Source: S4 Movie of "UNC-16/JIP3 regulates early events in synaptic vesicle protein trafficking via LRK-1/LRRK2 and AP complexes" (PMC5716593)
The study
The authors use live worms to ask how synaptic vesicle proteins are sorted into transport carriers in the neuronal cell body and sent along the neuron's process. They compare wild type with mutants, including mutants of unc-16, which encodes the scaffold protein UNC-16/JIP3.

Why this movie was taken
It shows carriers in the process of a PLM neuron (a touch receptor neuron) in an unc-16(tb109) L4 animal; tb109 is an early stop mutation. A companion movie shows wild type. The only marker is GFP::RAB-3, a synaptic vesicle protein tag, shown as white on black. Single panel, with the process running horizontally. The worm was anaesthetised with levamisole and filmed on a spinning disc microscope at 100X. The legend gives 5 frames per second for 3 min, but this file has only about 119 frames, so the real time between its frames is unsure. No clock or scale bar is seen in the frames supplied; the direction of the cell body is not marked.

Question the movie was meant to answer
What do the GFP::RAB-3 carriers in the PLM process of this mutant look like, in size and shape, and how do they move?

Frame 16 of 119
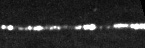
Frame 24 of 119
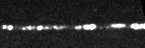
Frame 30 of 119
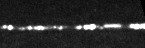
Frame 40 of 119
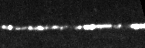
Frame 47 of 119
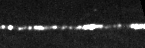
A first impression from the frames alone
The long carrier is not slowed by the first two deposits: it crosses them about twice as fast as it moves between them, and pauses in open stretches. Seen by eye on the contact sheets: the carrier's rear covers only about half a carrier length in frames 16-30, including the pause at 19-25 with little RAB-3 ahead of it, and about 1.2 lengths in frames 68-88 between deposits. Its front then covers about 1.8 lengths in frames 88-102 while crossing the far-side body. Between rear entry at frame 54 and the front position at frame 65 it covers about 1.2 lengths in 11 frames, if length is constant. The third, outermost site does not fit: about 0.75 length in frames 105-119. Established: stationary vesicle clusters in touch neurons can coincide with crowded or actin-rich sites where cargo stalls. Inference: these deposits may sit off the long carrier's track, or lie where more or better aligned microtubules let a large cargo engage extra motors, so pausing is set by the track or motors rather than by visible RAB-3 crowding. Uneven sampling of the shortened file could distort speeds.

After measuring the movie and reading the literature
No consistent speed-up of carriers at deposits
In one mutant worm neuron, long vesicle carriers move in runs and pauses; only one of four meetings with a bright standing deposit was about twice as fast as travel between deposits, and two of the four were slower, so a general speed-up at deposits is not shown.

The tests the claim needs most, true frame times and a microtubule marker in many animals, cannot be run from these files. Of the tests that can, several go against it.

The question is whether very long RAB-3 carriers in an unc-16 PLM process go faster, not slower, at standing RAB-3 deposits. I measured both ends of the first carrier at half height; it is 14-15 px long where both ends are clear, so positions hidden behind a deposit can be inferred.

The first reader's distances hold. The first carrier crosses body 1 at about 1.4 px per frame and body 2 at 1.8-1.9, against a mean of 0.88 between them, but meets body 3 at 0.74. The second long carrier in the same movie was not considered: it runs at about 2.2 in the open stretch and at 0.7 as it enters body 1. So 1 of 4 meetings is about twice as fast, 1 of 4 is 1.6 times, and 2 of 4 are slower.

The rear-edge trace explains most of the contrast. The first carrier alternates runs of 1.0-1.3 with five stalls, and two stalls fall in the comparison stretch. Against run speed, body 1 is 1.25 times and body 2 is 1.6 times. Pauses are not confined to open stretches, yet they do not gather at deposits either: 4 of 5 have the front within 3 px of a RAB-3 peak, where chance is 57%. Speed does not follow RAB-3 at the front (r=0.10, p=0.69); a positive link at the rear reaches p=0.05, uncorrected, and leaves some doubt.

The fast run over body 2 is real in this file. The second carrier speeds up at about the same frames, which missing frames could cause, but it then slows while the first stays fast, and jitter and noise show no jump.

None of four other movies shows a speed-up; only two have a trackable long carrier. The paper's Fig 2a and Fig 4d show long carriers crossing static lines, and I found no speed by position in the passages read.

Published work already describes stalling at stationary cargo, ways past it, and pauses at microtubule ends. What is seen is one long carrier passing two deposits without hold-up. A speed-up at deposits, and any cause for it, is not supported.

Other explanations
1. Deposits off the track or with more microtubules speed large cargo (the first reader's idea): about 5%. For: bodies 1 and 2 are crossed without hold-up; the carrier lies slightly off the line of the bodies. Against: the second carrier slows threefold entering the same body 1; body 3; S6; no front correlation.
2. Crowding slows carriers on arrival: about 12%. For: second carrier at body 1, first carrier at body 3 and just short of body 1 (frames 32-37), S5. Against: stall positions are at chance (P=0.2-0.8); no slowing inside bodies 1 and 2; the second carrier was also slow earlier in open process, so its slowing may be the end of a fast burst.
3. Uneven frame sampling makes the fast stretch: about 8%. For: the second carrier also speeds up at about frames 86-93, and the file is shorter than the legend states. Against: it then slows while the first stays fast to about 102; frame differences, small-spot jitter and background correlation show no jump. Even decimation cannot be excluded.
4. Clipping over deposits hides edges: affects detail, not averages, which are bounded by clear rear edges before and after.
5. Brightness dip at frames 61-63 (saturated pixels 190 to 142): weakens edges inside the body-1 crossing, not the frame 52 and 68 positions.

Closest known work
Nearest opened: PMC6823667 (opened, passages), a review of axonal crowding. It cites Sood 2018 and Che 2016 for stationary cargo stalling or slowing other cargo, and describes multiple motors and track switching as ways past obstacles. Same: cargo meeting stationary cargo. Differs: the reported effect is slowing, which fits 2 of 4 meetings here. Sood 2018 and Che 2016 themselves were not read (PMC4695265 not in the open collection).
PMC7873188 (opened, passages): C. elegans synaptic vesicle precursors pause mostly at microtubule ends. Same: stop-and-go movement. Differs: motor neurons, ordinary carriers.
PMC11081264 (abstract only): LRK-1 and AP-3 sorting of carriers.
Left as new: only that one long carrier passed two deposits without being held up.

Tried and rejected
Cannot be run here: microtubule or motor marker, true frame times, many animals. Came out against the claim: second carrier at body 1, body 3. Came out null: stall positions against deposits; speed against RAB-3 except at the rear, p=0.05 uncorrected; dropped-frame tests. First edge tracker locked on static spots after frame 29 and was replaced. S6 tracking is unreliable before frame 128, and the drift-corrected rerun was noisy. Second-carrier centroid was contaminated by static spots after about frame 100, so its rear edge was used; that edge is not usable before about frame 87. I also withdrew my earlier reading that stalls near deposits are notable: they match chance.

